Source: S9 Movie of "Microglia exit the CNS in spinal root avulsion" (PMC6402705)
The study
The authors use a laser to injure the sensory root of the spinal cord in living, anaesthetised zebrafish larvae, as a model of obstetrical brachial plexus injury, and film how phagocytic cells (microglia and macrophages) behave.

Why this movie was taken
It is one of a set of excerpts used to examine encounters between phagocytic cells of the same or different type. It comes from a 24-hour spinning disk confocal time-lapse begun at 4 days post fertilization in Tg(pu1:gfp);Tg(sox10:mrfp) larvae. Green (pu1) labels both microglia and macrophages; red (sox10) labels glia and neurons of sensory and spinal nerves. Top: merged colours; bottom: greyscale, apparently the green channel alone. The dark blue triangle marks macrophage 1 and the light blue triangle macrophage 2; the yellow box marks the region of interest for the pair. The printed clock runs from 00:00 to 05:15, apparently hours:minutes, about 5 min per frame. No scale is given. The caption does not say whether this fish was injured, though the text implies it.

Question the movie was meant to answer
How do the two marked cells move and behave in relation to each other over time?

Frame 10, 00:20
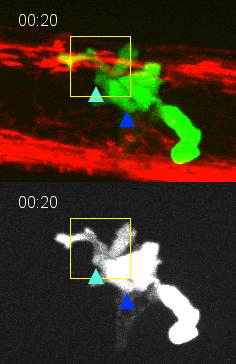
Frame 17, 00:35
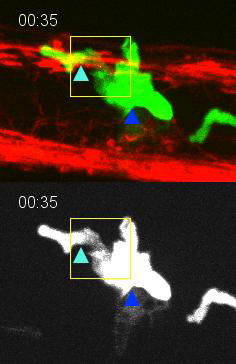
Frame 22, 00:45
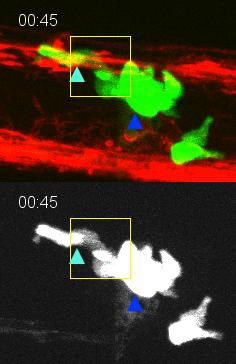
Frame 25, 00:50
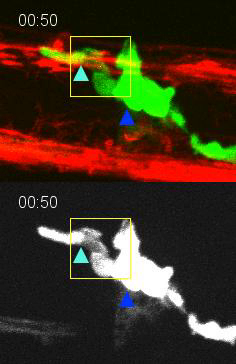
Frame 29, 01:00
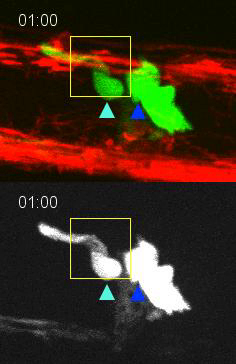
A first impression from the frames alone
The mass called macrophage 1 may hold two or more cells for much of the first three hours. Seen: a bright, smooth-edged cell abuts macrophage 1 at 00:20 and is continuous with it at 00:25. By 00:35 only a thinner separate profile lies farther along, so that bright cell is not clearly accounted for. From 01:20-01:55 a frayed process of intermediate brightness sticks out of the mass towards the second tract. At 02:50-03:05 a frayed body of similar brightness and orientation is uncovered there as a smooth, very bright cell leaves along the first tract. That leaving cell resembles the early smooth cell at least as much as the angular macrophage 1 of 00:00. Inference: the mass could have been macrophage 1 overlapping one or more neighbours, and the marker could have passed between cells. This would change the account of who crosses whom. Saturated GFP hides internal borders.

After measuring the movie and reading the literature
One marked macrophage may be several overlapping cells
In one zebrafish movie, the bright object marked as a single macrophage takes in a second bright cell and later splits into unlike cells, so the marker may have ended on a different cell from the one it began on.

The tests that would settle this, unsaturated z-stacks with a nuclear marker, cannot be run on the movie. What follows concerns one mass in one movie.

The film is presented as a meeting of two macrophages. The first reader suspected that the dark-marked mass held more than one cell. The beginning and the end support that. A separate, smooth, saturated neighbour touches macrophage 1 at 00:20 and is continuous with it by 00:25-00:30. At 02:45 a saturated cell leaves along the upper tract and the dark marker goes with it. Macrophage 2 and a dimmer, frayed, unmarked body stay. The frayed body is still there at 04:35-05:00, when both marked cells are elsewhere, so it is a further cell.

Which cell left? The neighbour in 4 of 4 isolated images, and the leaving cell in 13 of 13, have a mean green of 251-253; macrophage 1 in 3 of 3 has 220-235. The saturated core of the mass does not fall when a thin separate profile appears at 00:35, and in its one whole view that profile has 53-62% of the neighbour's signal. The neighbour therefore probably stayed and later left under the marker (60%).

Several measurements speak against certainty. Macrophage 2 alone varies from 174 to 233, so macrophage 1 could have brightened. The leaving cell is larger than the neighbour in all 13 images. At 01:05 the core is no bigger than one bright cell would give. Three of four views of the separate profile are cut by the field edge.

I also tested a red spot that seemed to tag the frayed body inside the mass. It hardly moves and outlasts the green around it, so it may be debris in the tissue, and I do not use it. The frayed body may be macrophage 1 (35%), but it has under half of its early signal; a dim cell that touches macrophage 1 at 00:05 is at least as good a candidate.

The paper does not mention these points. The S9 caption says that neither cell changes direction, and its macrophage plot stops two hours after contact, before a departure at 2 h 25 min. One of five other movies, S2, shows one bright mass splitting in two. Macrophages overlapping at a zebrafish wound are already described in PMC9503817.

What remains new is a doubt about identity in one illustrative movie. The pooled contact results are untested here, as is the reason the cells gather.

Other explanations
1. N left rightwards at 00:30-00:35, and M1 became brighter, then left (0.3). For: a separate profile lies on that side at 00:35-00:55; macrophage 2's brightness varies by about 60 units; 3 of 4 profile views are cut, so N's full size there is unknown. Against: core stays 1468-1653 px; whole view at 00:45 has only 212 k. The frayed body is then another cell that joined unseen.
2. Frayed body is not M1 but the dim cell entering from the right at 00:00-00:10, or another phagocyte (0.6; compatible with the best explanation and with rival 1). For: that cell touches M1 at 00:05-00:10 and had mean 142 when partly in view; the frayed body has 140 k against M1's 306-403 k. Against: not followed through the merge; M1's later place would be unknown.
3. M1 and N fused (0.03). Against: later separation into unlike bodies. No membrane evidence either way.
4. One cell throughout, enlarged by saturation (0.05). For: at 01:05 the core is no more than one bright cell gives. Against: 1 visible merge and 1 visible split.
5. Splice, repeats or drift (under 0.02). Repeats are display duplicates; tract drift is 0-0.2 px in 31 images, 01:45 onward; earlier register judged by eye only.

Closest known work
PMC9503817 (opened by passages): after zebrafish larval brain injury, macrophages are 'closely clustered, overlapped and intercrossed' in 3D. Same: overlapping macrophages at a wound. Differs: brain stab, large network, no tracking identity question. PMC6402705 (source, opened by passages): same movie, presented as two macrophages. Left as new: only the doubt about identity and cell number in this one published example. PMC12615266 and PMC8009680 (cell-tracking methods, seen as search listings, not opened) concern tracking in crowded tissue in general. Four searches found no re-examination of this movie.

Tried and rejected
Red spot as a tag for the frayed body: rejected after a check (nearly fixed, survives loss of green around it). Large red inclusion near (150,120): also near-fixed until 03:00, rejected. Summed-green conservation: mass plus macrophage 2 is 809 k at 00:35 and 826 k at 00:45 against 632 k at 00:15, but M1 was already joined to macrophage 2 and clipping distorts sums. Internal M1/N edge in the less clipped panel: not found. Fig 4A match by eye: none obvious. Brightness as microglia/macrophage class across movies: display scaling differs and markers/tracts contaminate components. First-draft statements that the frayed body carries debris and was tagged inside the mass from 02:05 are withdrawn.

